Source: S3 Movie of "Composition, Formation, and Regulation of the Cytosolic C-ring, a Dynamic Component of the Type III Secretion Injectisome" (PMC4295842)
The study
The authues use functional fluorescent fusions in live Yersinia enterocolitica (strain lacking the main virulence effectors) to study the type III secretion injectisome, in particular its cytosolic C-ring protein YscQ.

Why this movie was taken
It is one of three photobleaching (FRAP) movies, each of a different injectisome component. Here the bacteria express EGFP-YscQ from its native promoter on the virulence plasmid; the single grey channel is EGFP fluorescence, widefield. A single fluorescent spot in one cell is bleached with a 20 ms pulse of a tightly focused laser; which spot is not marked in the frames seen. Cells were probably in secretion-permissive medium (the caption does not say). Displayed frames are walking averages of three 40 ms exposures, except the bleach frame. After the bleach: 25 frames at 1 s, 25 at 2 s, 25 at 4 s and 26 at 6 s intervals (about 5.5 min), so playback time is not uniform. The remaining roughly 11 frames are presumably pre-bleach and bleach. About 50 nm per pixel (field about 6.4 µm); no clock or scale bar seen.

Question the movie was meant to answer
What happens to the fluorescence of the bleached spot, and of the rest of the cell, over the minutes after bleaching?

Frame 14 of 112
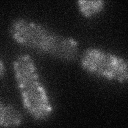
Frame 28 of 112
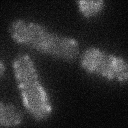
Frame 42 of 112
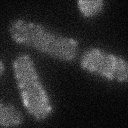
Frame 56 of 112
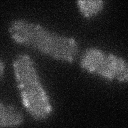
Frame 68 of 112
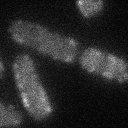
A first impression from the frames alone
Docked YscQ returns at the bleached site long after the surrounding cytosol has refilled. Seen: the spot is absent after the pulse and still not distinct at about half a minute (frame 42), although the cytosol around it is by then nearly even. A weak spot is present by frames 54-61 and is clear by frames 67-80, at its old position. Inference: fluorescent YscQ replaces bleached YscQ on a stationary injectisome. The lag behind the local cytosol suggests that release of docked subunits, not supply by diffusion, limits the rate. It also makes dark-state EGFP an unlikely source of the spot signal. Focus changes prevent a precise rate from one spot.

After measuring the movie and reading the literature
Bleached injectisome spot refills by subunit exchange
One bleached secretion-machine spot regained its YscQ signal over one to two minutes, as the source paper reports; the claimed delay behind the surrounding cell signal could not be shown statistically in this single spot.

The main added claim, that the spot lags the cytosol, did not pass its test. I compared the half-time of the spot with that of the signal beside it in 12 ways; all 12 intervals include zero, and 3 of 12 point the other way. With one spot and unsteady focus the movie cannot settle it. No mock bleach, fixed cell or focus marker is available.

The return itself is real in the one YscQ spot bleached. It is the lower of two foci flanking a pole, the one circled in Figure 3C. I measured its height over the local cell signal. Just after the pulse it had none, while its partner kept 41%. It reached 9% at 30 s, about 20% at one minute, 40% at 81 s and 48% at 160 s, in its old place. Over that time none of 13 other peak sites in three cells rose as much; 12 fell. Sites without foci stayed level. Focus still matters: some unbleached spots faded and later regained up to 46 grey levels, against 74 for the target. Target over partner reached about 1 near 90 s, ranged from 0.9 to 1.4, and fell to 0.69 at the end. The YscC and YscV spots did not return, two of two.

This is the source paper's result, from 20 spots with a mean half-time of 68 s; a later study found 56 s. My estimates run from 42 to 72 s by method.

Does release set the rate? Probably, but mainly on evidence from elsewhere. Free YscQ complexes diffuse at about 1-2.4 µm²/s, so a free pool should even out over this cell in about a second. A 2024 paper states that dissociation controls exchange, and the source equates half-time with lifetime. In this movie, zero early excess and a driven model favour it, but the model has a free focus factor, and the side signal had itself not begun to recover at 13 s.

The diffuse signal kept its bleach gradient for tens of seconds. I infer, untested, that much of it is docked YscQ above and below focus, so 'cytosol' is partly the same exchanging population. Neighbour cells show smaller drifts of the same measure without bleaching, so the time course is rough.

Dark-state EGFP is unlikely because the half-bleached partner showed no net recovery in the first 100 s, but it has no direct control. Overall this is a reported, ordinary result; the lag is a reasonable idea that this single spot does not establish.

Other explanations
1. Focus or tilt returns the site. For: unbleached spots fade and regain up to 46 grey levels; both polar spots fall at the end. Against: over the same window 0 of 13 other sites rise as the target does; the partner does not rise as the target nears it. About 7% as main cause; certain as a distortion.
2. EGFP dark states. For: whole cell rises 0.65 to 0.73 in 16 s and one neighbour cell 0.95 to 1.01; photoswitching acts over seconds in FRAP. Against: excess is 0.04 at 16 s; the half-bleached partner shows no net recovery in the first 100 s. No EGFP control. About 3%.
3. Supply-limited recovery: the spot follows a slowly refilling local signal. For: half-times not separable in 12 of 12 comparisons. Against: near-zero early excess and fast published diffusion. About 30%.
4. New injectisome. Against: same place, parity in under 2 min; for SctD, recovery was judged orders of magnitude faster than new production. Under 3%.

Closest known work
Nearest: PMC4295842 (source, opened): same spot and conclusion; lacks the local-cytosol comparison, which proves inconclusive here. Nothing firm is left as new.
PMC10769875 (opened, passages): says the exchange rate 'is controlled by the dissociation rate and that free binding sites are quickly re-occupied'; same inference from site occupancy rather than a lag.
PMC12603124 (opened, passages): EGFP-SctQ t1/2 56.2 ± 4.7 s; SctD 176.5 s.
PMC5490264 (opened, passages): YscQ complexes about 2.4 µm²/s without the membrane ring.
PMC9769973 (opened, passages): SctQ peaks at 1.3 and 4.8 µm²/s.
PMC4161238 (opened, passages): flagellar FliN recovery constants 45-90 s, treated as k_off.
PMC4169462 (opened, passages): photoswitching artefacts in FRAP.

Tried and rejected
A start delay of the spot: no better than a plain exponential (delta AIC -0.1). Spot slower than local signal: not shown, 12 of 12 intervals include zero; with partner normalisation two of four comparisons put the spot faster. Drift: under 0.4 px. Neighbour spots as focus standards: too variable. Paper-like ratio against local excess, 50 s (39-69) against 72 s (45-140): no demonstrable difference. Rates from the driven model: indicative only, because of its free focus factor.

